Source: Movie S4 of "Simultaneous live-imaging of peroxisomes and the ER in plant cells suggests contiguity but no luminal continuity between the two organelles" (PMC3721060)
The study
The authors image peroxisomes and the endoplasmic reticulum (ER) together in living cells of Arabidopsis thaliana seedlings carrying fluorescent markers for both, to examine how the two organelles relate in space and time.

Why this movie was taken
It belongs to the part using the apm1-1 mutant (apm1/drp3a), in which peroxisomes do not divide efficiently and are abnormally elongated, giving a larger area to compare with the ER. Living hypocotyl cells, no drug treatment stated. Green: GFP-PTS1 in the peroxisome matrix. Red: RFP in the ER lumen. Confocal microscopy. Three panels: green alone (left), red alone (middle), merge (right). In the first frame the red panel and the merge do not seem to match exactly, so the panels may be out of step. Scale bar 10 µm. The caption gives 165 frames and 33 s; this fits the playing time of the file, so the real interval is unsure. No clock is printed.

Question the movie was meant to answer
How do the shape and position of peroxisomes compare with the arrangement of the nearby ER over time?

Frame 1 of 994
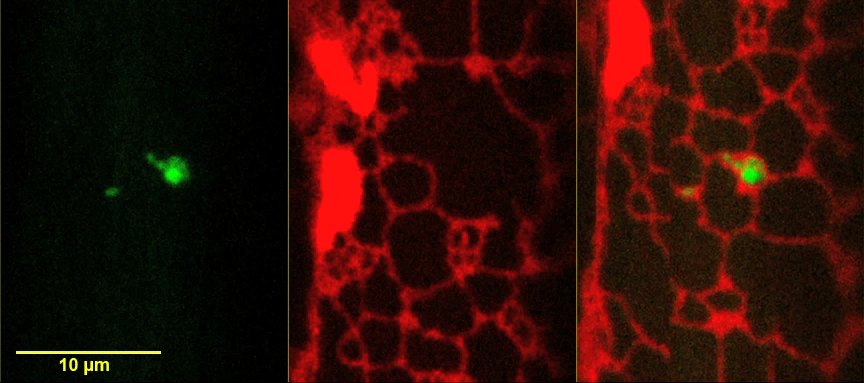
The cortical cytoplasm of a hypocotyl cell is a thin layer pressed between the plasma membrane and the large vacuole, so peroxisomes and ER share very little depth. The ER here, with RFP in its lumen, forms a polygonal net of tubules meeting at junctions, with a few small sheet-like patches. The large, intensely RFP-filled bodies near the cell edge are probably ER bodies, dilated ER stores common in Brassicaceae seedlings. In plant cells, actin and myosin drive much of the movement of both organelles. Peroxisomes normally elongate, constrict and are cut by dynamin-related proteins including DRP3A; apm1 plants, which lack normal DRP3A, have fewer, elongated peroxisomes (PMC9110829), so long, undivided ones can serve as tracers of their surroundings.

At the start, GFP-PTS1 shows one peroxisome with a rounded body about 2 µm across and a short, thin extension, plus a much smaller matrix-filled profile about 4 µm away. In the merge, the body sits in a tight piece of ER, its extension follows the adjoining tubule, and the small profile also lies against the ER. The separate ER panel shows largely the same net displaced by about 15 µm, so the field had shifted and only the merge can be used for position. One frame cannot tell attachment from crowding; the test is whether peroxisome and ER change shape and move together.

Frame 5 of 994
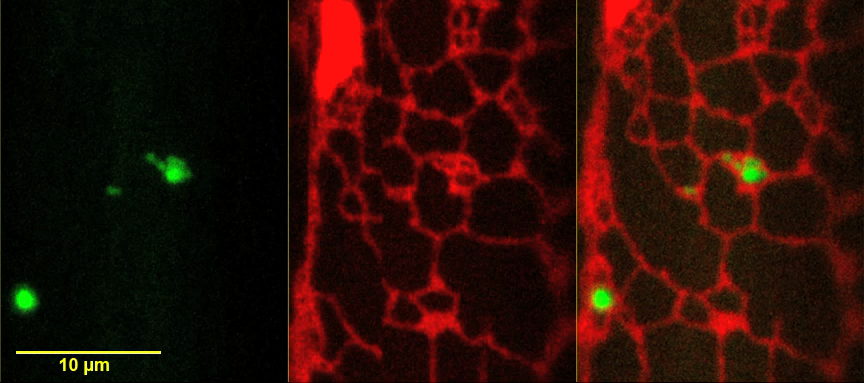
The ER around the central peroxisome holds its arrangement over this short step, and so does the peroxisome. GFP-PTS1 still fills the same rounded body with its thin extension, and the smaller profile nearby has not moved. The separate ER panel now repeats the ER of the previous merge, so it trails the peroxisome signal by one image and the merge alone shows the two at the same moment. Seen without the matrix signal, the body sits in a tight patch of ER with small gaps, one close to the brightest matrix, while the small profile lies on a widened ER patch. The peroxisome probably occupies that gap, with ER wrapped around it; shared immobility still does not prove attachment.

A second, rounder peroxisome, about 1.5 µm across, has entered view beside ER at the cell edge. The ER body and neighbouring mesh along that edge shift together by about 5 µm across a straight seam, while the net beyond it stays put, so this is probably the end of a field displacement during scanning rather than ER remodelling. The same displacement is enough to bring the round peroxisome into view.

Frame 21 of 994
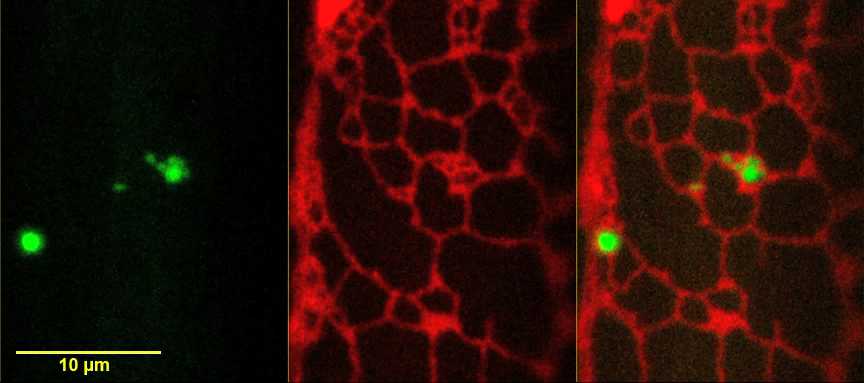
The round peroxisome is being carried along the strand of ER and cytoplasm at the cell edge, while the central peroxisome stays in place. GFP-PTS1 shows the round one about 4 µm further along, toward the large ER body, with its shape unchanged, while most of the cortical net beside it in the merge keeps its position, so this is real transport. Probably myosin XI drives it along actin bundles in that strand; whether it moves its own cargo or is swept along in flowing cytoplasm cannot be told. The strand's ER also changes, with denser membrane now further along and meshes opening beside it.

The central peroxisome stays in its ER patch, whose small gap has flattened slightly without any matching large change in the matrix. The small profile shifts only about 0.4 µm, still beside ER. Peroxisome mobility here therefore differs with local surroundings. The seam in the ER panel is gone, supporting an image offset.

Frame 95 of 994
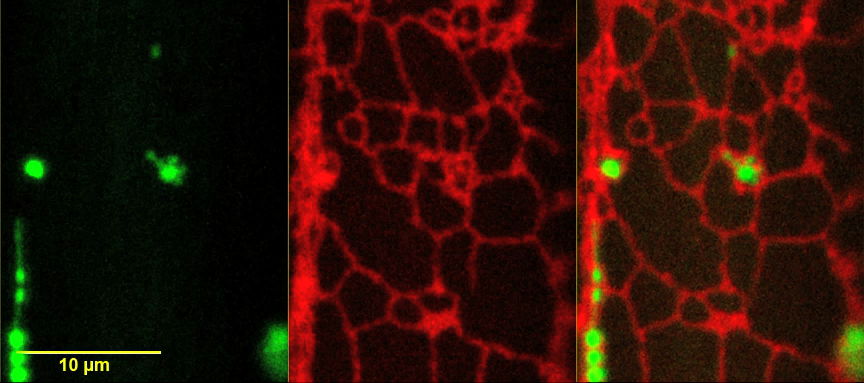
Streaming along the strand at the cell edge now brings in an undivided peroxisome, a clear sign of the apm1-1 defect. GFP-PTS1 shows a beaded chain at least 11 µm long, led by a thread and trailing large swellings, and lying parallel to the strand's ER. Beads joined by thin matrix bridges fit constriction without final cutting, although separate peroxisomes in file could look similar toward the rear. Myosin XI pulling or flowing cytoplasm probably stretches it along actin.

The round peroxisome moves about 5 µm along the strand, mostly early, then nearly stops at a rounded bulge in the ER. The small profile, probably the same one, leaves its ER patch, passes the tip of the central peroxisome's extension and runs several micrometres to another tubule.

The cortical ER also builds a cross-link one polygon away from the central peroxisome: a blind-ended tubule sprouts into the large mesh, stays a 1–2 µm spur for several images, then lengthens to the far side and cuts off a narrow polygon. Myosin-driven growth and RHD3-type fusion probably explain it. The central peroxisome keeps its place and extension during this, and while ER on its other side opens into small, ladder-like meshes. Local anchoring is thus likely, but ER rearrangement need not reshape a peroxisome.

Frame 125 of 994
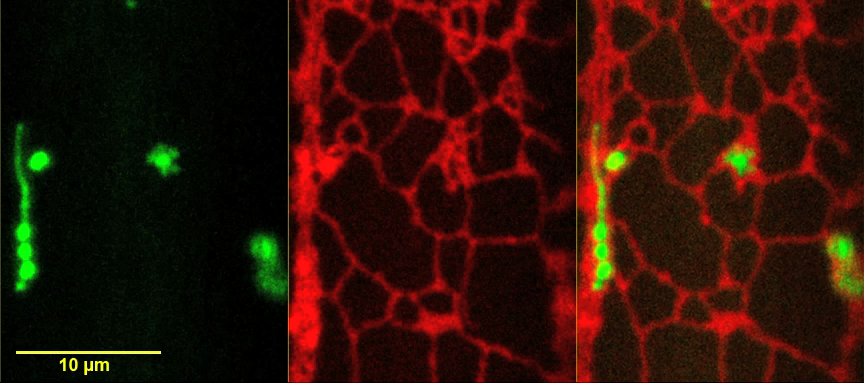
Streaming carries the long peroxisome forward as one unit, supporting a single undivided organelle over separate ones in file. GFP-PTS1 shows its tip advancing about 1.6 µm and then about 5 µm in two successive images, with the order of its three large swellings kept. The leading small beads smooth into a continuous tubule, so the beading is partly reversible and matrix probably redistributes along a shared lumen. The thread slides past the round peroxisome, which barely moves beside its remodelling ER bulge: neighbours in one strand can be held or transported.

A blurred, elongated peroxisome at the opposite edge travels the same way at a steadier pace, about 3 µm per image. The long peroxisome's burst is therefore probably a local acceleration rather than a longer time gap. The small profile also runs on toward the net's edge.

The central peroxisome loses its extension, shifts about 1 µm while it and its ER patch both elongate, then rounds up into a lobed body as the patch becomes denser. At the same time the ladder-like meshes open into larger polygons. Matched in the same images, this coupling tempers my previous note; shared actomyosin forces could also explain it.

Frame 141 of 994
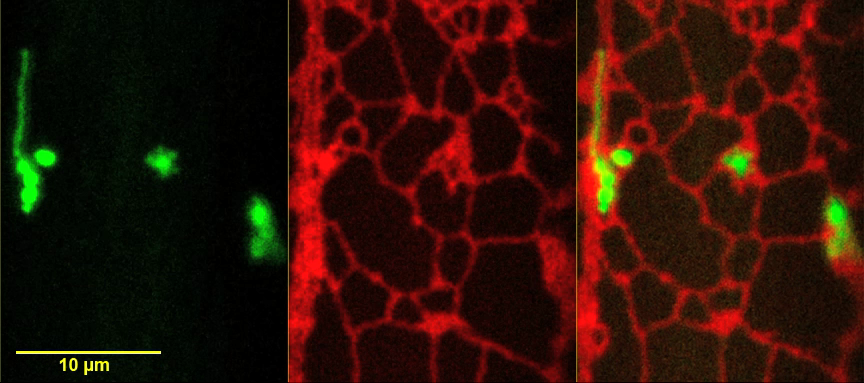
The long peroxisome keeps moving as one continuous organelle. GFP-PTS1 shows its tip and rear both advancing about 5 µm, so its length stays near 11 µm and there is little net stretching over this interval. Its rear swellings crowd into a slightly zigzag cluster beside the round peroxisome, which shifts only about 0.5 µm away from the strand and flattens. Crowding probably deforms both as they squeeze past in the thin cytoplasm; they show no clear sign of fusing.

At the opposite edge the blurred peroxisome advances about 2.5 µm, and in the merge dense ER signal lies on the peroxisome itself and moves with it. Close wrapping by ER that travels in the same stream could explain this, as could spill-over of bright GFP into the ER channel.

The central peroxisome hardly moves and stays lobed, with small gaps in its ER patch lying beneath its lobes, as if the ER were shaped around the organelle. The surrounding polygons largely persist, so the fixed cortical net and the streaming cytoplasm behave differently. The small profile has left view.

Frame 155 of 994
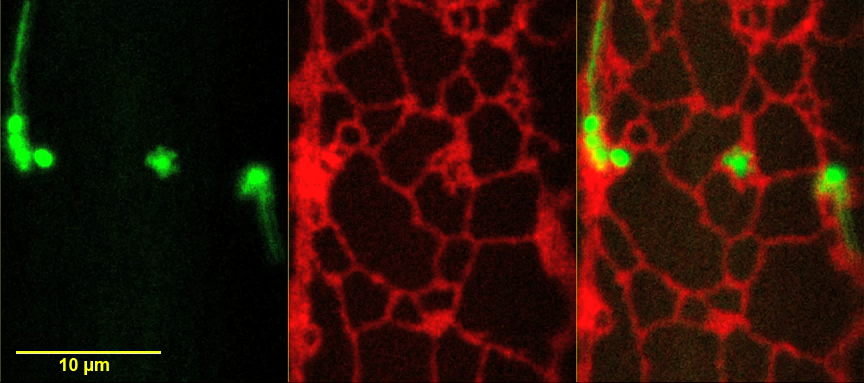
The stream keeps carrying the long peroxisome as one unit. GFP-PTS1 shows its swellings advancing about 3 µm while keeping their order, and its thread now runs out of view. The visible part alone is nearly 12 µm, so the organelle has lengthened slightly, probably under pull from the front or drag on its bulky rear. Its last swelling now abuts the round peroxisome, which hardly moves; contact alone shows neither tethering nor fusion.

The peroxisome at the opposite edge changes shape: its head advances about 2 µm and compacts while a thin tail extends back nearly 5 µm. Uneven pull with a lagging or held rear could draw this out, though a change in focus may help reveal the tail.

In the merge, the densest ER signal in the strand coincides with the long peroxisome's swellings, and the strand thins farther back, where a mesh widens. Membrane carried with the organelle or GFP spill-over could produce that match. The central peroxisome barely changes, and its ER patch keeps small gaps that lie under its lobes.

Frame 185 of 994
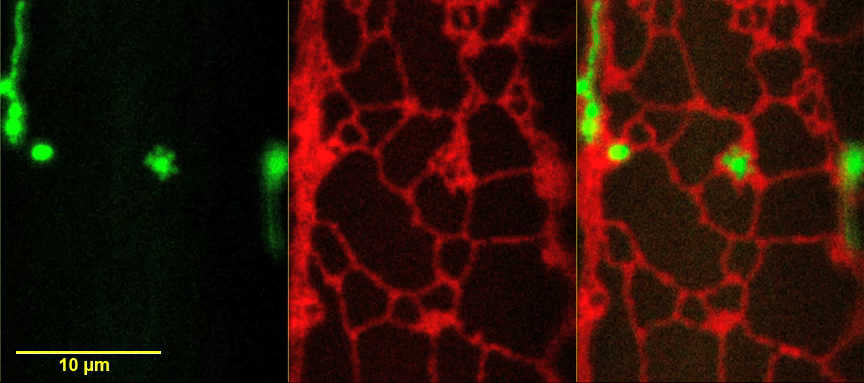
The long peroxisome pulls free of the round one, so their contact was neither fusion nor a firm tether. GFP-PTS1 shows its rear swellings moving about 2 µm forward and straightening from a cluster into a line, while the round peroxisome shifts only about 0.5 µm and flattens, still beside the ER junction below a small ring-shaped mesh. The ER there probably helps hold it, or it lies outside the flow. The long peroxisome's thread is now thicker and slightly bent, suggesting less tension than before.

Most of the separation happens in the first of the two images here, and the second shows little further advance, so forward transport has stalled. The large mesh beside the strand widens toward the cell edge. At the opposite edge, the peroxisome shifts edgeward by more than 1 µm, its tail aligns with the strand, and dense ER signal stays at its head throughout. Outward shifts on opposite sides argue against stage drift and fit actin-strand rearrangement.

The central peroxisome and its ER patch barely change.

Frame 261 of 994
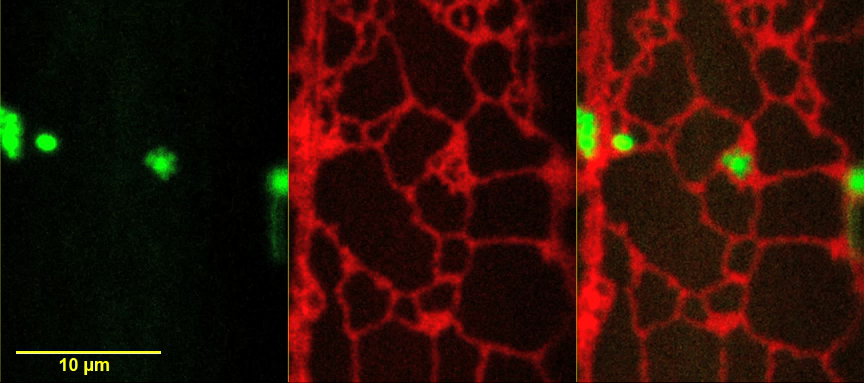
The long peroxisome loses its stretched form: its front end recoils while its bulky rear stays nearly in place, supporting the earlier hint of falling tension. The tip of its GFP-PTS1-filled thread re-enters view and draws back at least 7 µm over several images, leaving a cluster about 4 µm long whose rear slips back only about 1 µm. The thread was probably pulled out by myosin or flow at its front, and release lets the membrane shorten without division, though the cluster touches the image border and part could be folded out of view.

The round peroxisome moves about 0.7 µm forward and inward. The dense wedge at its ER junction shifts with it, but in the merge that wedge lies largely within the peroxisome's own outline, so it could be closely wrapped ER or GFP spill-over; a push from the crowded cluster is another possible cause. At the opposite edge, a peroxisome's head backs up about 1 µm toward its nearly stationary tail end, as if pull eased there too.

The strand's ER loosens ahead of the cluster into small meshes but stays dense beside it. The central peroxisome again barely changes.

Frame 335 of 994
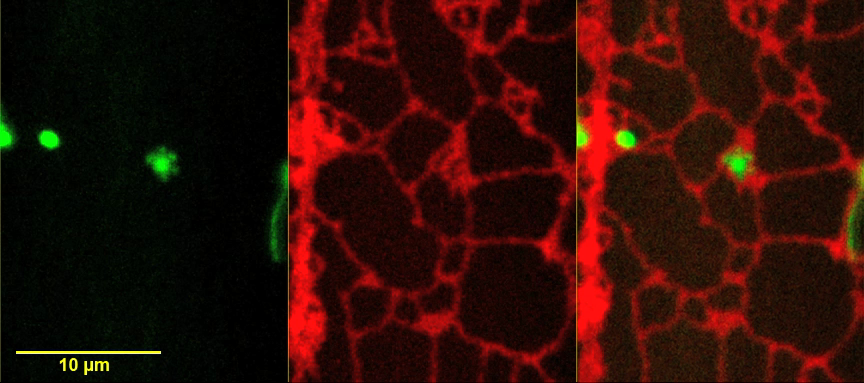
The peroxisomes on both flanks now slip sideways out of view, in opposite directions, while the cortical net between them stays put. That rules out simple drift and fits local movement of the streaming strands. The GFP-PTS1-filled cluster thins gradually to a small remnant at the border, so its shape can no longer be judged.

On the opposite flank, the peroxisome's head leaves late. Its tail end stays in place as the visible tail lengthens to about 6 µm, brightens and bows along an ER tubule of matching curve. Tethering to that ER, or a shared actin track, could hold the tail to this path. The tubule sharpens too, so focus probably adds to the brightening.

The round peroxisome only tilts, late, by its ER junction. Nearby, a junction slides along, its tubule straightens and a polygon toward the net's far side shrinks. The gaps in the central ER patch partly close again, yet its lobed peroxisome barely changes, so matching of shape to ER remains selective.

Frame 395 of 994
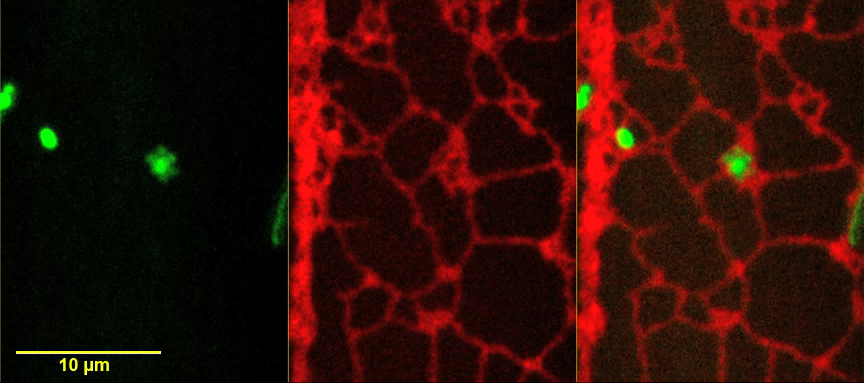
Transport resumes along both flanks, while the cortical net still holds the central peroxisome in place. The GFP-PTS1-filled remnant, probably the rear of the long peroxisome, travels about 3 µm along the strand in its earlier forward direction, then slows near the end. It comes back into view as a compact, two-lobed body, so its earlier thinning was at least partly displacement out of view. It probably re-engaged myosin or flow.

On the opposite flank the tail's long-held end advances about 1 µm and dims. Any hold there was thus temporary, though focus or sideways slip probably adds to the dimming.

The round peroxisome only turns, its long axis tilting toward the strand as the ER beside it opens into small meshes; it keeps its junction.

Near the central peroxisome, a small ER polygon closes into a single tubule, probably by its sides zipping together, and a blind-ended tubule projects into a large mesh near the strand. The lobed peroxisome barely responds, so remodelling one junction away does not reshape it.

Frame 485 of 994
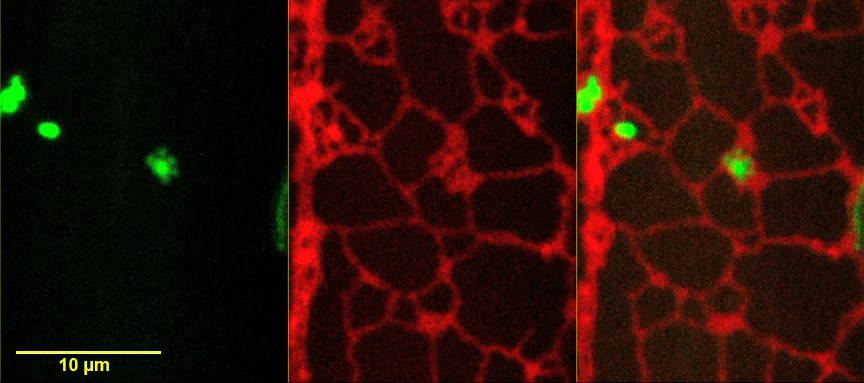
The ER builds a new cross-link near the central peroxisome. The blind-ended tubule noted earlier first withdraws to a broad stub at the strand; then a tubule spans the large mesh, joins its far side and continues across the neighbouring mesh, so both are divided. In plants, myosin XI can pull ER tubules out and RHD3-type proteins fuse them at junctions; that probably happens here, though the growing tip is not clearly caught. Before this, the strand's dense ER draws back about 1 µm, widening the mesh.

GFP-PTS1 shows the long peroxisome's rear cluster slipping about 1 µm sideways into view, with several knobs still joined and little advance along the strand. The round peroxisome turns until its long axis lies across the strand and shifts about 0.6 µm, within a persisting pocket of small ER meshes, so its hold allows pivoting. The opposite tail slips edgeward.

The central peroxisome stays lobed on its fluctuating ER patch: that patch, rather than the wider net, probably sets its position.

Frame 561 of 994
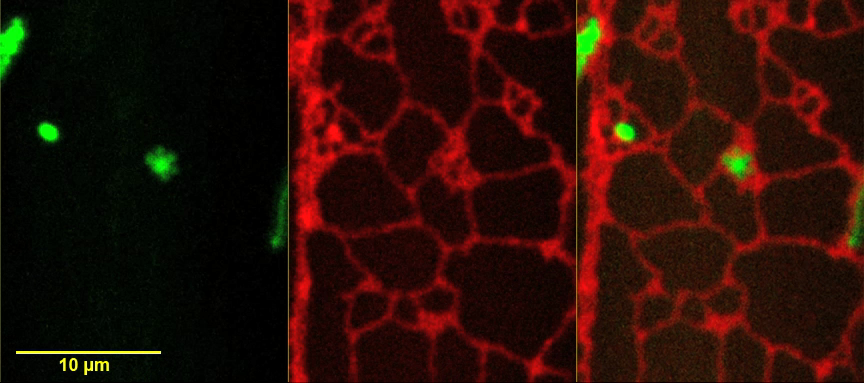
The long peroxisome moves steadily forward along the strand again, so the sideways slip was only a pause in its transport. GFP-PTS1 shows the front of its visible cluster advancing about 4 µm and its rear only 2 to 3 µm, while the knobs line up along the strand and the rear tapers. Renewed pull at the front against a lagging rear could draw it out, though material slipping in from the image border may add to the length. Dense ER moves alongside for a while, then the strand thins behind it, as expected of shared actomyosin flow.

The round peroxisome tilts back and forth without leaving its pocket of ER, supporting a hold that permits pivoting. The opposite tail straightens and slants slightly, its end staying near the same place.

The new ER cross-link persists across the large mesh, but a small triangular mesh beside its continuation closes, probably as tubules slide together. The central peroxisome keeps its position and lobes, again unaffected by this nearby remodelling.

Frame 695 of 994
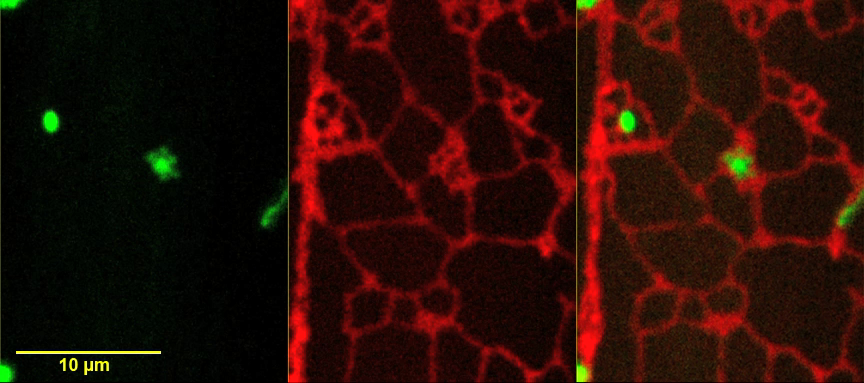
The cortical ER again adds a cross-link from a visible growing tip. From a tubule one polygon away from the central peroxisome, a spur about 1 µm long extends, lengthens, and late in the interval joins the tubule on the far side, cutting off a small mesh. Myosin-driven extension, then RHD3-type fusion, probably explains it. The central peroxisome stays lobed and in place.

GFP-PTS1 shows the long peroxisome's rear drawn into a beaded tail that first stays almost still while the front runs out of view, then follows by about 4 µm over three successive images, until only a remnant remains at the image border. Pull ahead of a lagging rear fits this. The strand's ER slims behind it, and another peroxisome edges into view farther back.

The round peroxisome turns late to lie along the strand, shifting about 0.8 µm, and its ER pocket reshapes with it. At the opposite edge, the tail's end bends inward and moves forward about 1.5 µm as the adjoining polygon side bows inward in the same images. Both fit local coupling, although shared actin movement could produce the same match.

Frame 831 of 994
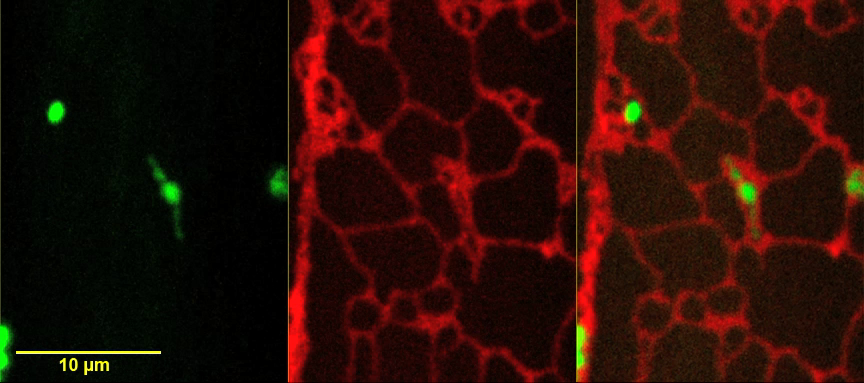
The central peroxisome finally stretches, and its own ER patch stretches with it, the strongest evidence so far for local coupling. GFP-PTS1 shows the lobed body, about 2 µm across, sliding nearly 3 µm and then settling back to about 2 µm, while drawing out a beaded arm one way and a thin thread the other, reaching about 7 µm, without visible division. The ER patch is reshaped into a band along the same line, with dark spaces where the arm's bead and body sit, as if the ER lined the peroxisome. A blind-ended ER tubule grows past the next junction, running about 3 µm beyond the thread's tip; later both thread and tubule shorten. Matched extension suggests attachment, but myosin pulling both along one actin bundle would look similar. The wider net's earlier changes left this peroxisome alone, so its own patch matters most.

At the opposite edge, the tail bends, leaves its held position and compacts into a body about 2 µm long, as if released, though part lies outside view. The small mesh made by the recent cross-link closes, so that link was short-lived. The round peroxisome again tilts and shifts only about 0.7 µm within its ER pocket.

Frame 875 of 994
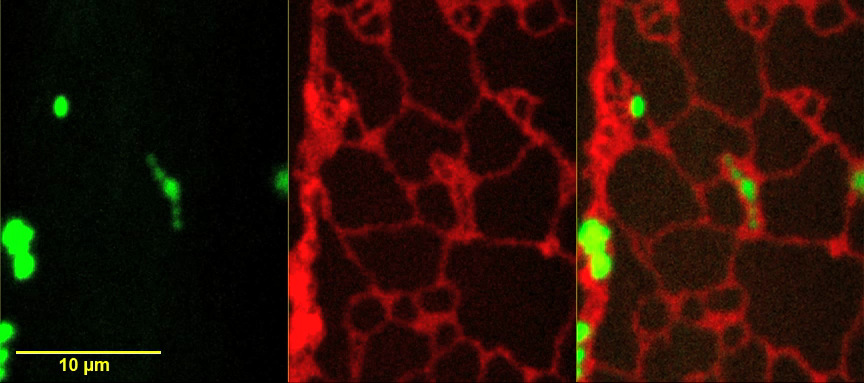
The stream along the strand now brings in another large peroxisome, while the central one partly recoils together with its ER. GFP-PTS1 shows knobbed, matrix-filled swellings advancing about 7 µm toward the round peroxisome. The front swellings slow relative to those behind, closing a gap into a cluster about 4.5 µm long. The swellings could be joined as one apm1-1 peroxisome or crowded in file, since part lies out of view. Strand ER thickens for a time ahead of the cluster, probably as cytoplasm piles up in actomyosin-driven flow; the brightest ER signal lies on the cluster itself, where GFP spill-over may add to it. The round peroxisome turns along the strand but shifts only about 0.5 µm, staying with its compacting ER pocket.

The central peroxisome's thread shortens by about 0.7 µm and gains a terminal bead at an ER junction. The blind-ended tubule beyond that junction withdraws too. The ER band flanks the thread on both sides as near-parallel lines, dark where the matrix lies, so the thread appears to run in an ER-lined channel. Matched extension and now matched retraction strengthen local coupling, though easing pull on a shared actin track remains possible. The beads stay joined, with no visible division.

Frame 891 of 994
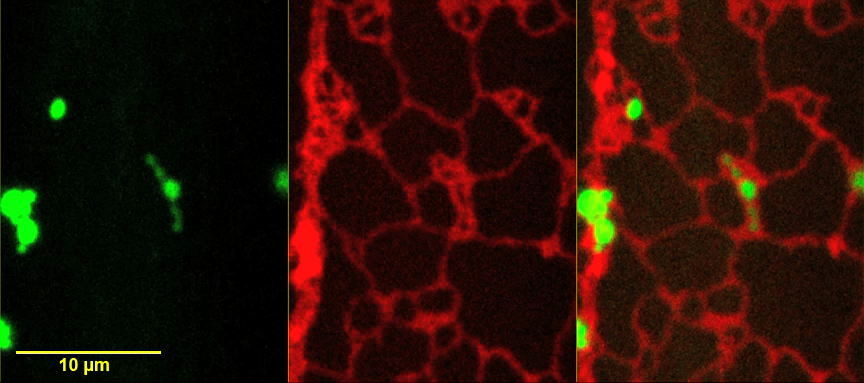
Flow along the strand keeps pushing the large peroxisome cluster forward as one connected mass. GFP-PTS1 shows its swellings advancing about 2 µm in the same order in this single step, while a small knob appears at the front flank and another trails behind. The joined knobs fit an undivided apm1-1 peroxisome, although tight crowding is not excluded. Only one swelling now shows behind it, so the wider gap may be a lagging part or one slipping out of view. In the merge the densest ER signal stays on the cluster as it moves, through carried ER or GFP spill-over, and the strand is thinner behind it, so it says little about ER flow by itself.

The round peroxisome only tilts and shifts about 0.3 µm, so it still resists this flow.

The central peroxisome holds position and length, but its thread's beads blend into a smoother tubule, suggesting the beading is reversible and not committed division. ER still lines the body and thread on both sides, and its ladder-like gaps lie where the peroxisome's swellings are. The ER's fine structure there therefore partly records the peroxisome's own shape.

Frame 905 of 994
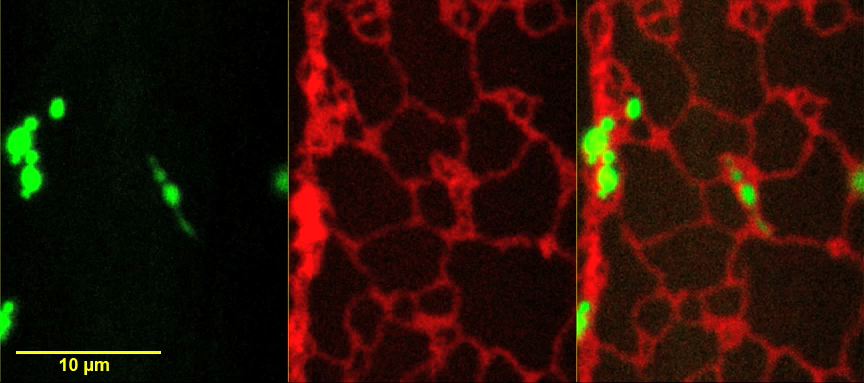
The large peroxisome cluster keeps moving along the strand and now stretches, revealing more of its linked structure. GFP-PTS1 shows its leading knob advancing about 5 µm but its rear swelling just under 4 µm, so the chain lengthens from nearly 5 to about 6 µm, and a small bead now bridges the two main swellings. Pull at the front against a bulky rear could do this; the bridge favours one undivided apm1-1 peroxisome over crowded neighbours. The dense ER signal travels with the cluster in the merge, so ER and peroxisome may be carried together, though GFP spill-over cannot be excluded. The round peroxisome stays in place as the cluster draws level.

The central peroxisome's thread swings about 1.2 µm sideways to line up with the opposite arm, lengthening the organelle to just over 6 µm, while its body shifts only about 0.4 µm. The ER band swings onto the same line in the same image. The thread still ends where this band meets the crossing tubule, so its tip may be tethered there or pulled along the same actin. The arm beads again, supporting reversible beading, and ER still encloses the body and the arm's bead.

